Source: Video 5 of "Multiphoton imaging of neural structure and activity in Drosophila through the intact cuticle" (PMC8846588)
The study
The authors develop two- and three-photon imaging of the adult Drosophila brain without removing the head cuticle, and test it for structure and for neural activity.

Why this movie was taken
To record brain activity and walking together around a food odor. A food-deprived male with a semi-compressed, fixed head walks on an air-supported ball. Mef2-GAL4 drives the calcium sensor GCaMP6s (brighter when calcium rises) in mushroom body Kenyon cells; two-photon excitation at 920 nm. A trial is about 60 s of clean (mineral oil) air, 3 s of apple cider vinegar, about 60 s of clean air. Top left: side view of fly and ball. Top right: walking path, apparently the fictive path from ball tracking, yellow dot probably current position. Bottom left: imaging field with outlined γ-lobe compartments γ2 to γ5, scale bar 50 µm. Bottom right: ΔF/F per compartment, drawn in full from the start; shaded band probably the odor, red line probably current time. Clock apparently min:s:fraction; played at 5×.

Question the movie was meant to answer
Do γ-lobe calcium signals and the fly's walking change during the trial, when, and do the compartments differ?

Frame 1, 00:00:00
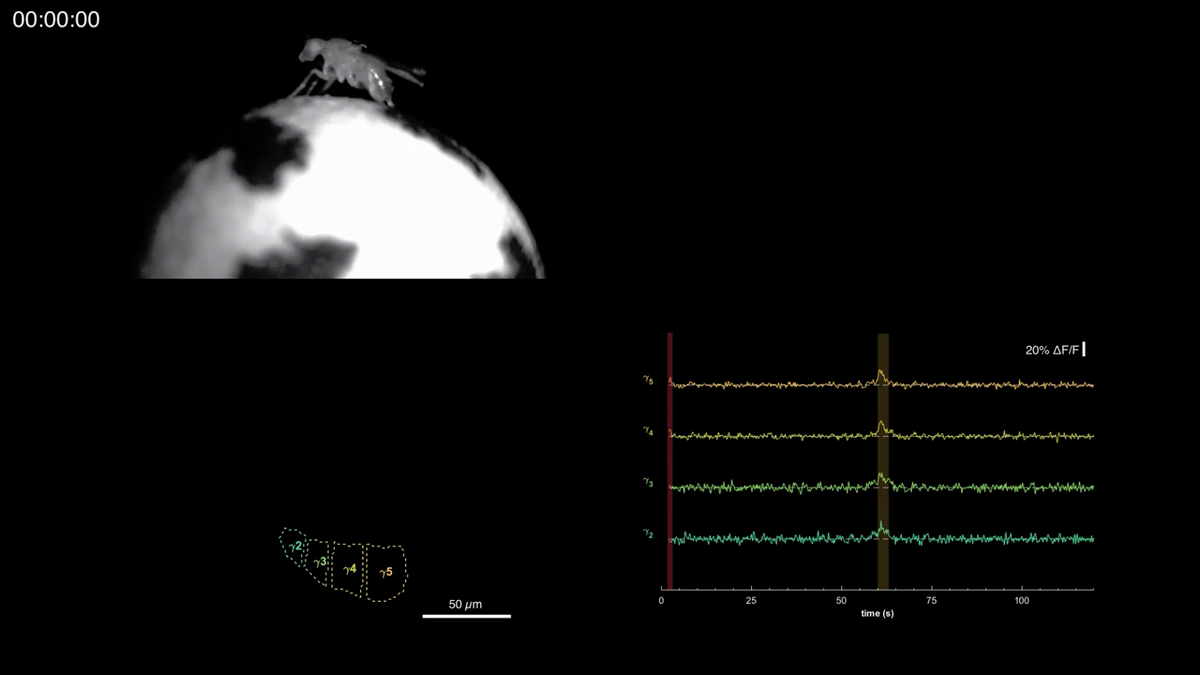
The fly's mushroom body, a centre for odor learning and odor-guided behavior, is about to be tested while the animal is free to walk. Kenyon cells receive odor input from antennal-lobe projection neurons in the calyx, and each odor normally fires a sparse subset. γ Kenyon cell axons run through the γ lobe toward the midline, passing in series through compartments where distinct dopaminergic neurons and output neurons meet them. GCaMP6s here reports calcium in those axons, pooled over many cells; dopamine can tune it locally, so compartments sharing the same axons need not respond alike. Vinegar is a food cue, and hunger generally strengthens attraction to it, so the trial asks whether a brief pulse changes both lobe activity and walking.

Now the fly is in clean air, about a minute before odor. It stands upright with its legs on the ball and wings folded back; one frame cannot show whether it is walking, and no path has accumulated. The imaging field shows only the γ2–γ5 outlines, so resting activity must be read from the traces, which start near baseline. Drawn in advance, they show a small transient in all four compartments around the odor, roughly 15–20% ΔF/F, that the coming frames can be checked against.

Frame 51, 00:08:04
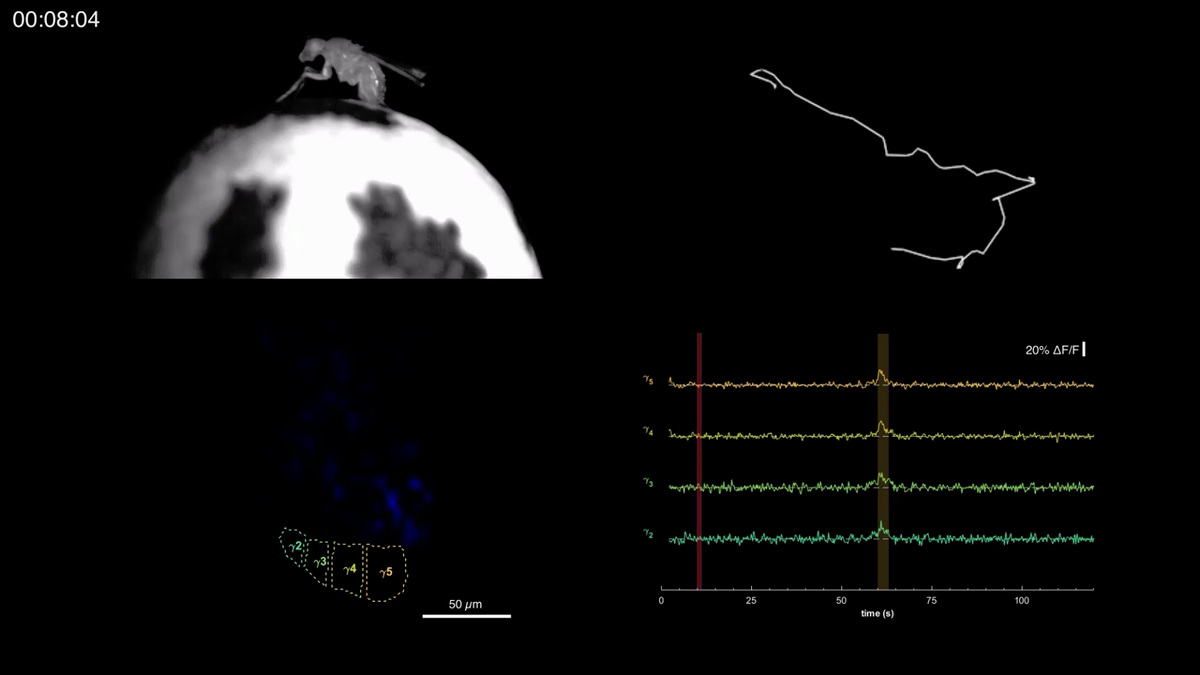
The hungry fly is already walking on its own in clean air, with no vinegar to trigger it. Its legs turn the ball and its path runs fairly straight, then begins to weave. The fly almost stops between about 4.5 and 6 s, when the ball barely turns and the path hardly grows, then veers sharply and heads partly back by 8 s. This looks like spontaneous, probably exploratory walking, with pauses and turns generated internally. Hunger may add to the drive, but there is no fed fly here for comparison.

The γ Kenyon cell axons show no matching calcium event: all four compartment traces stay within baseline noise through walking, slowing and turning. Weak, shifting signal lies just beside the outlines, most of it at the γ5 end. The outlines fall almost wholly outside the imaged area, so they are probably a key drawn clear of the lobe, and this signal is probably the lobe itself, too weak to count as a response. In other work, movement modulates γ-lobe dopaminergic neurons. Here any such influence on pooled axonal calcium is too small to see, or is confined to a few cells. Walking alone therefore does not appear sufficient to produce the transient drawn at the odor.

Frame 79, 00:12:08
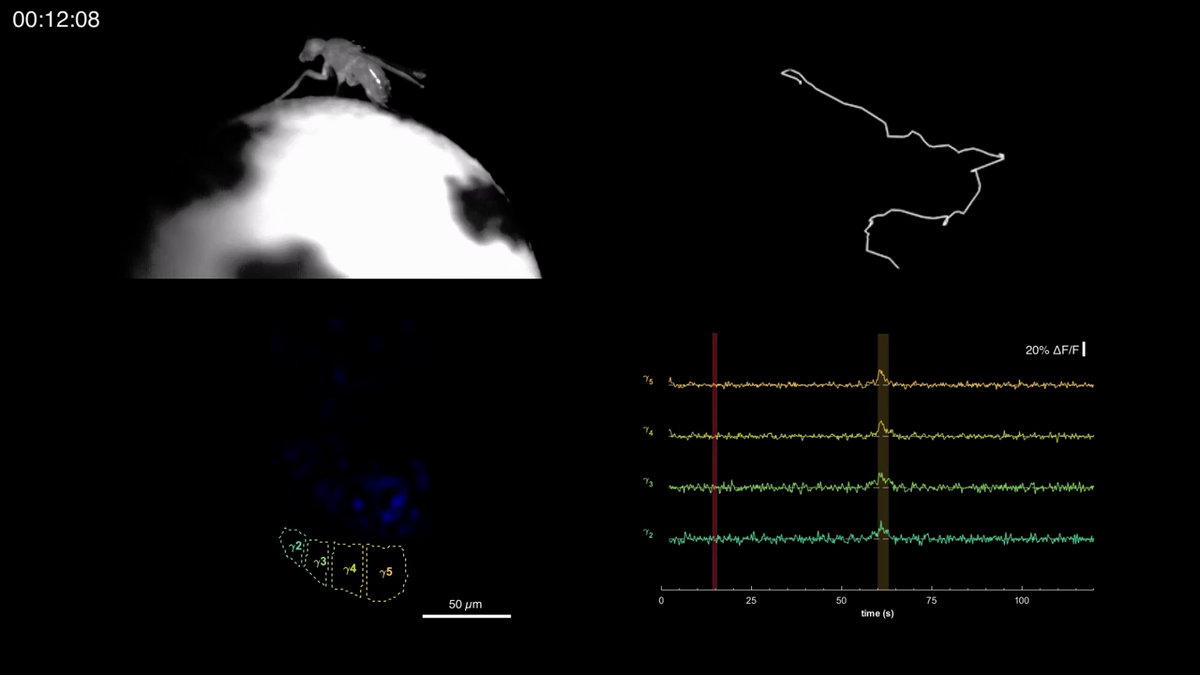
The fly stops and then starts again on its own, still in clean air and about 45 s before the odor band. From about 9 to nearly 12 s it stands with its legs planted in almost the same posture; the ball barely turns and the path gains only tiny nudges. By 12.8 s it is walking again, the ball has rolled well round, and the path has bent away from its earlier heading. Walking thus comes in bouts. In other work, brain and descending neurons that act on leg circuits in the ventral nerve cord halt and restart walking; something similar probably operates here, unseen.

The γ Kenyon cell axons register neither the stop nor the restart: all four compartments stay at baseline. The weak lobe signal keeps flickering while the fly stands still, so leg movement is not needed to produce it. It is probably baseline fluorescence and detector noise rather than a movement signal.

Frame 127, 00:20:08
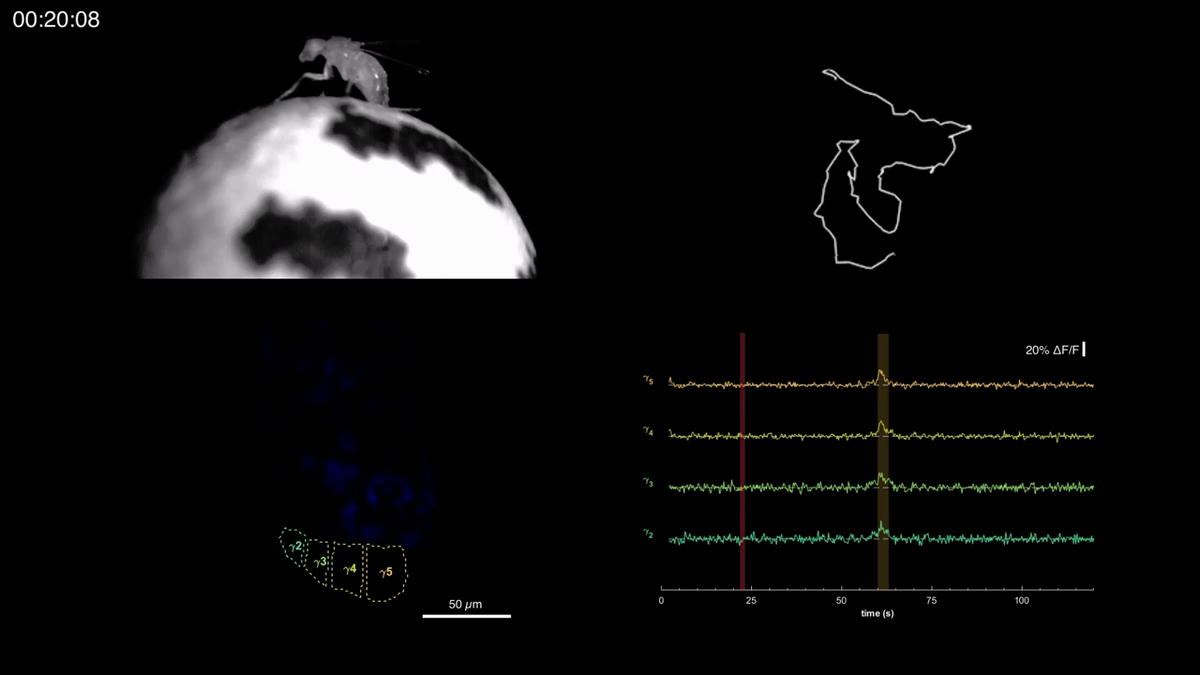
The hungry fly now searches in loops, walking steadily in clean air with no long stop like the earlier one. It swings round in a U-turn soon after 13 s, heads back, makes a hairpin near 16-17 s, then curves round again by 20.8 s while the ball keeps rolling beneath it. The two wide bends turn in opposite directions, so its steering is not a constant one-sided bias from the mount. Left-right differences in descending neuron drive probably produce these turns, as in other walking flies, in which many walking-related descending neurons encode turning [PMC9605690]. Doubling back keeps the fly in one area without any odor to guide it.

The γ Kenyon cell axons stay at baseline in γ2–γ5 through each reversal, extending the earlier result from walking and stopping to sustained turning. Kenyon cells have high firing thresholds and fire little without odor, which would explain the silence. The weak lobe signal still flickers, with no consistent link to the turns.

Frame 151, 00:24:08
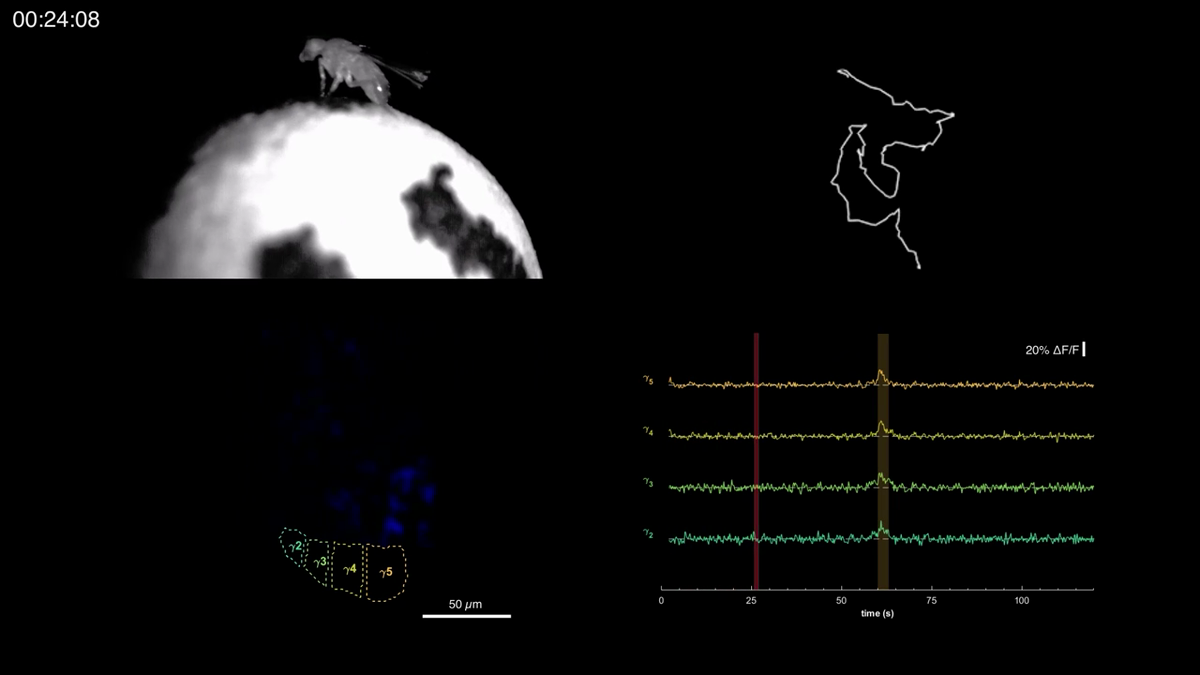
The fly ends this search with another spontaneous stop, still about 35 s before odor. It makes a sharp turn near 21 s, leaves the curve it had been tracing, and walks a fairly direct stretch until it halts at about 23 s. From then to 24.8 s the ball and path do not move, and the fly stands with its legs gathered beneath it. The halt is quick rather than a long slowing, which suggests an active switch out of walking, probably a descending command to the leg circuits, although a mechanical cause cannot be excluded.

The γ Kenyon cell axons again stay at baseline in γ2–γ5 through turn, walk and halt. The trace cursor runs about 1.5 s ahead of the clock, but either reading falls on flat trace. The weak lobe signal brightens at its γ5 end both while the fly walks and after it stops, so it does not track movement. This second stop gives the odor period a firmer comparison: a pause there would not by itself be evidence of an odor response.

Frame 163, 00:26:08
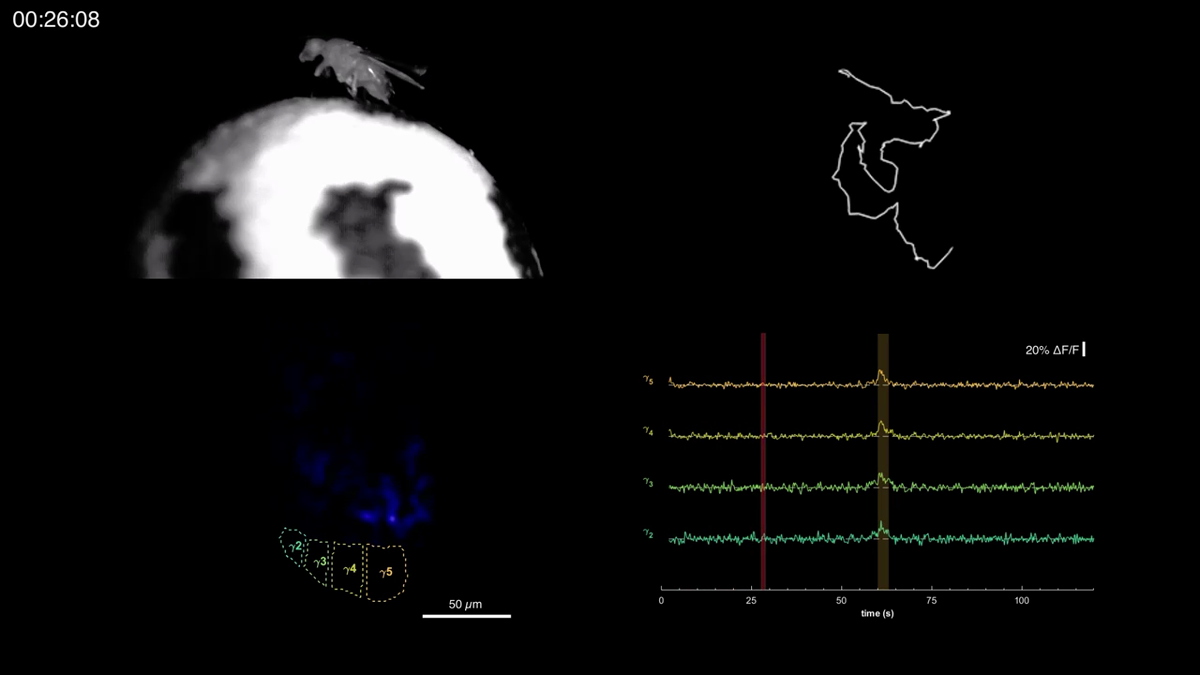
The fly ends its stop unprompted, still more than 30 s before the odor band, and leaves in a new direction. It holds still until about 25.4 s, then reaches a foreleg forward and shifts its stance, nudging the ball slightly. The path gains only a short stub until 26.4 s. By 26.8 s the ball has rolled well round and the path has bent sharply back. The restart thus begins with small leg adjustments and grows within about a second into full stepping, probably as descending drive recruits leg circuits that were idling. The first stop also ended with a changed heading, so pauses may be points where this fly reorients, though two cases are only suggestive.

The γ Kenyon cell axons stay at baseline in γ2–γ5 through stillness and restart. The weak lobe signal dims as the legs first move, then brightens during walking, but it was also clear while the fly stood, and the traces show no matching rise.

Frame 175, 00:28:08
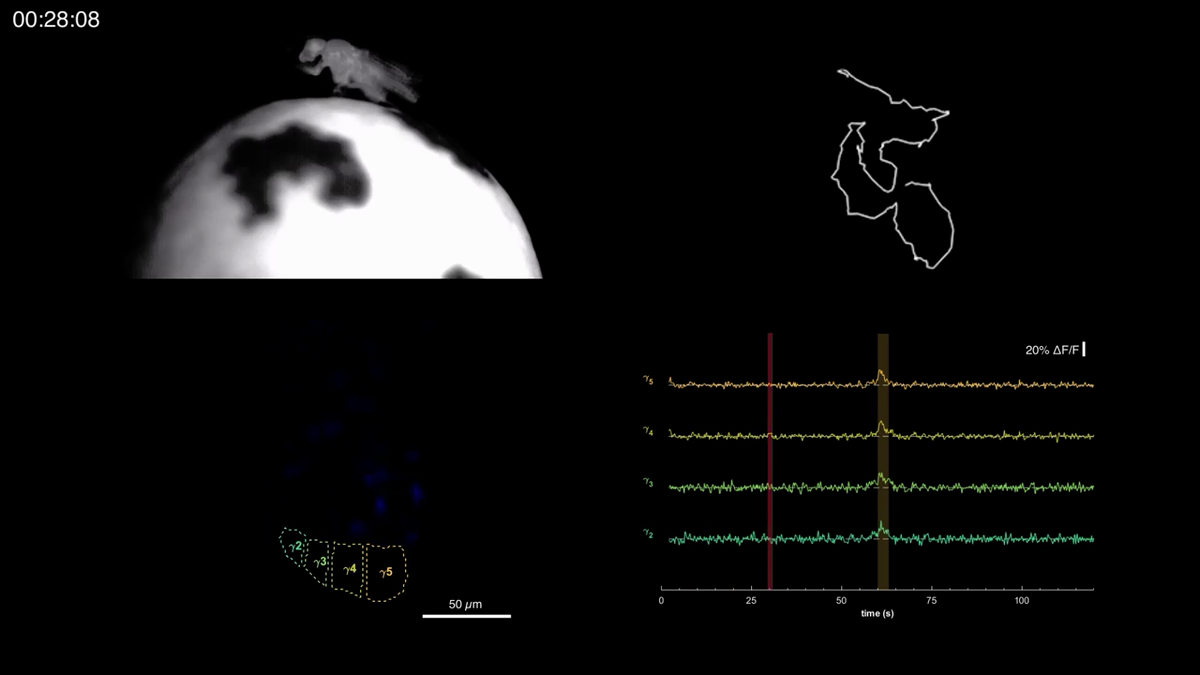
The fly now turns its restart into a long, one-sided curve that carries it back toward ground it covered earlier, still about 30 s before odor. From 26.8 s it walks steadily as its path bends smoothly by roughly a quarter turn. It advances little between 27.8 and 28.4 s, then turns more sharply by 28.8 s to close most of a loop. The ball turns under it in the same sense at every step, so a sustained left-right imbalance in stepping, probably set by descending steering neurons, drives the curve, with a briefer, stronger turn added at the end. Much of the reorientation therefore happens during walking, which weakens my suggestion that pauses are where this fly chooses a new heading.

The γ Kenyon cell axons stay at baseline in γ2–γ5 throughout the loop. The weak lobe signal fades by the end, but the imaging panel refreshes only about once a second, so it cannot be matched to individual steps or turns.

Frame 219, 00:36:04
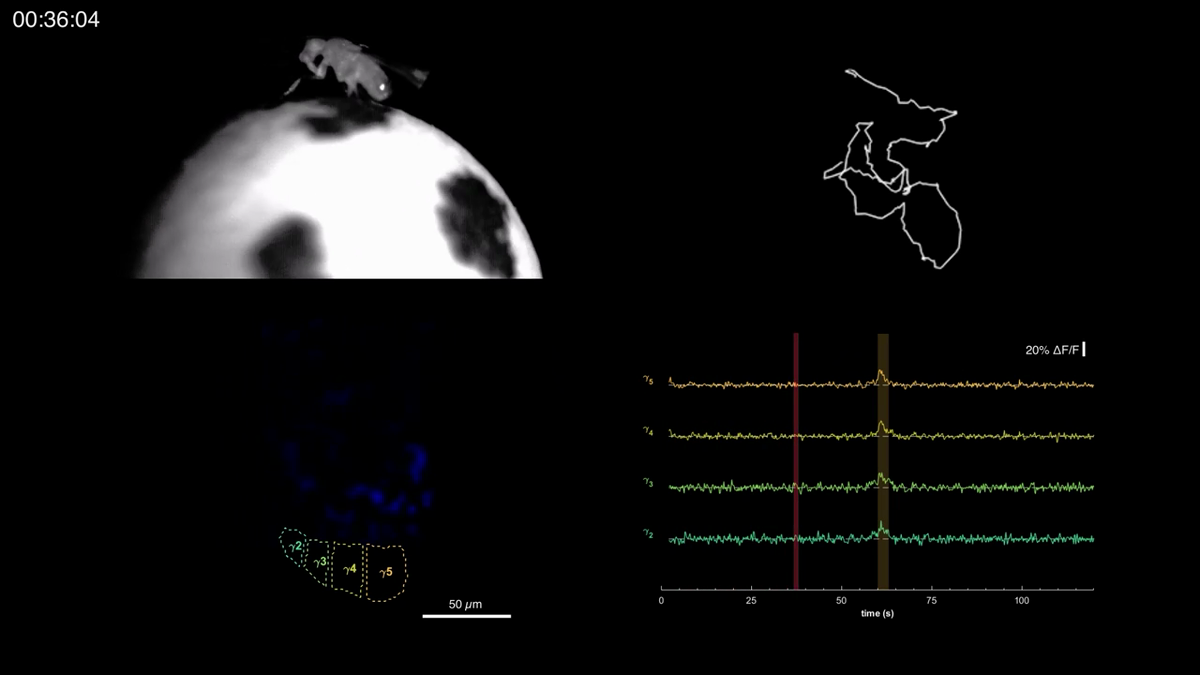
The hungry fly pauses again without any odor cue, then resumes a tightly folded search about 24 s before the odor band. From about 29.8 to 32.4 s its path gains almost nothing and the ball only rocks slightly, while the forelegs are lifted and moved ahead of the head and the other legs stay planted. This looks less like inactivity than a switch of leg use, probably a bout of foreleg rubbing or reaching in place of walking. By 33.8 s the fly is making short doublings, and after 35.4 s a larger excursion crosses older path and reverses sharply. Walking therefore again builds from small movements to larger ones, probably as descending drive brings all six legs back into coordinated stepping.

The γ Kenyon cell axons stay within baseline noise in γ2–γ5 throughout. The weak lobe signal is bright during the pause, fades in the early doublings and returns later, again giving no consistent link to walking. The repeated pauses and reversals broaden the behavioral baseline against which any odor-related turn must be judged.

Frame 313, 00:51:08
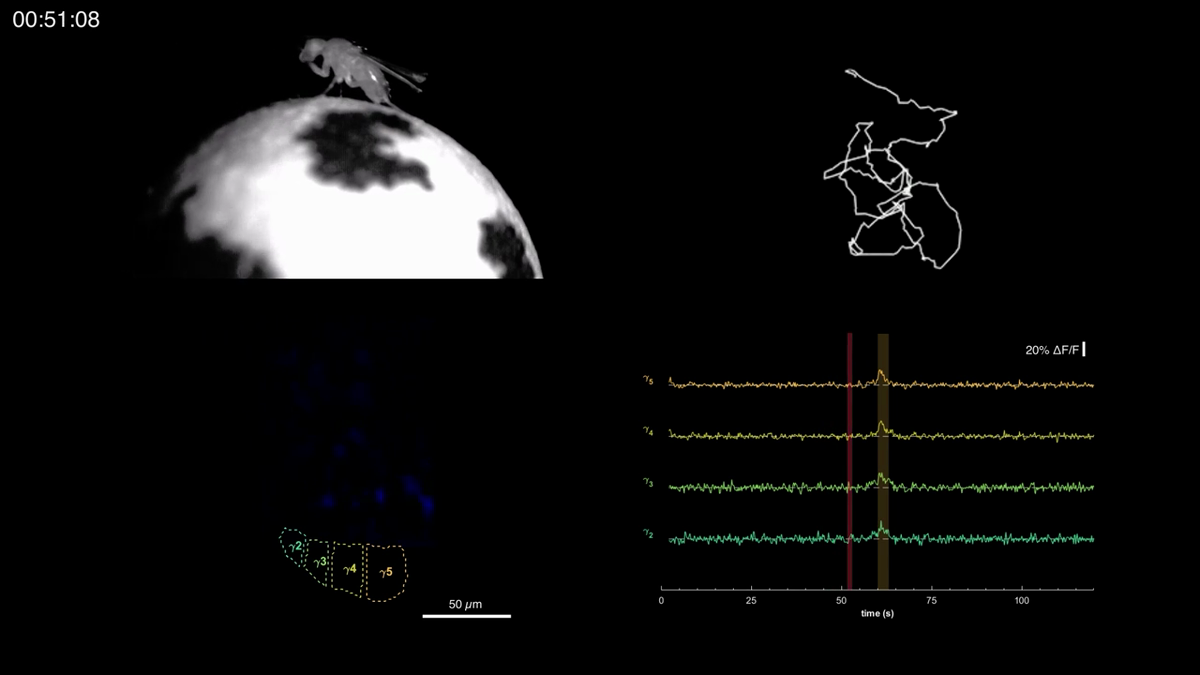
The hungry fly makes another looping search, then stops walking and turns to its forelegs, starting about 12 s before the odor band. It keeps walking from 36 s to about 47 s, rolling the ball through large changes of orientation. Its path makes an excursion, turns sharply, and folds back into ground already covered, so internally generated turning still keeps it local without odor. By 47.4 s it has halted. To 51.8 s the path is fixed and the ball only rocks, while the mid and hind legs stay planted and the forelegs are repeatedly raised, reached forward and drawn back to the head. This is probably foreleg rubbing or head grooming. In other work, walking is actively braked while flies groom [PMC11446846], which fits stepping being suppressed while foreleg circuits stay active.

The γ Kenyon cell axons remain at baseline in γ2–γ5 through search, halt and foreleg movement, so vigorous foreleg use does not raise pooled axonal calcium either. If the fly is still off its feet when odor arrives, calcium could be judged with little walking to confound it, but a restart alone would not prove an odor response.

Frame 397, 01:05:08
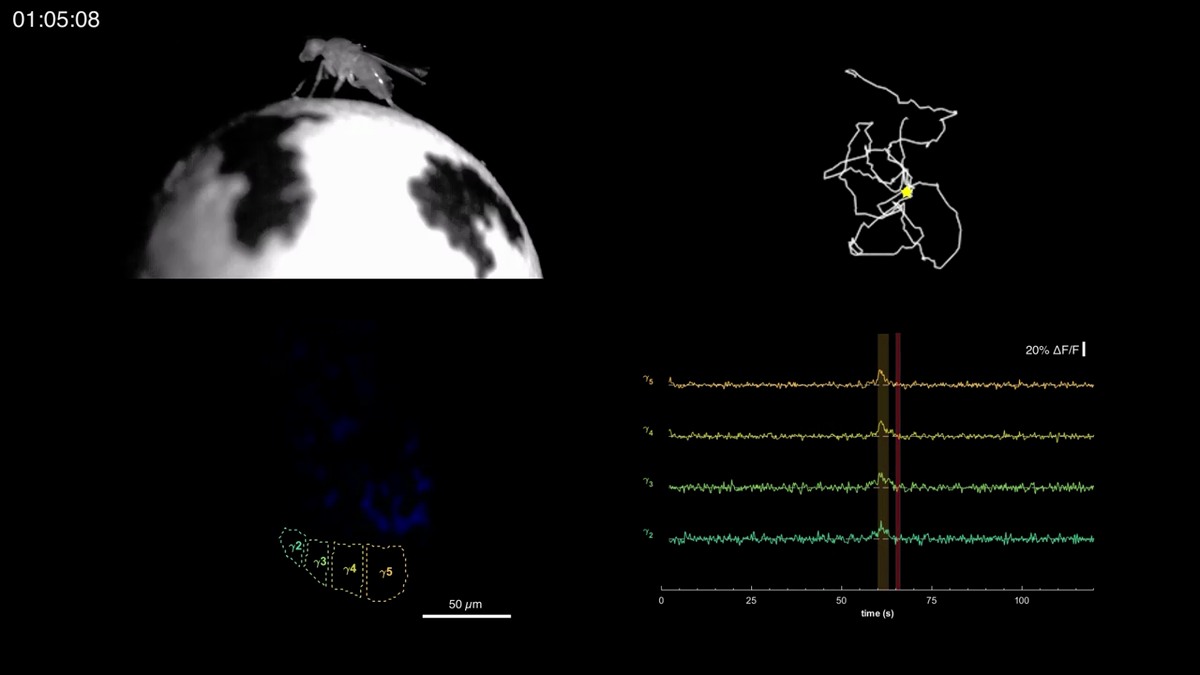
The γ Kenyon cells respond to vinegar in a fly that has just gone still. From 51.8 to 59.4 s it goes on moving its forelegs around the head, probably grooming. As odor starts, near 60 s, both forelegs come down and the fly holds almost motionless until about 63.4 s. The lobe brightens at once, peaks within about 1 s, falls to about two thirds by the end of odor and a third by 64 s, and is at baseline by 65.4 s. Projection neurons probably drove it, with walking excluded as the trigger; decline during the pulse suggests adaptation. The traces rise by about 16–20% ΔF/F in all four compartments, cleanest in γ4 and γ5. A small rise before the band, clearest in γ2 and γ3, has no counterpart in the imaging field.

The signal has the curved form of the medial lobe, thick at the γ5 end and thin toward γ2, so the outlines are displaced from it. Overlapping β/β′ axons may contribute, including the small spot near the midline tip.

Walking resumes from about 64 s, within 1 s of odor offset, on a path leaving the marker, which appeared with the odor and marks its place. Offset-triggered search is plausible; earlier spontaneous restarts leave it unproven.

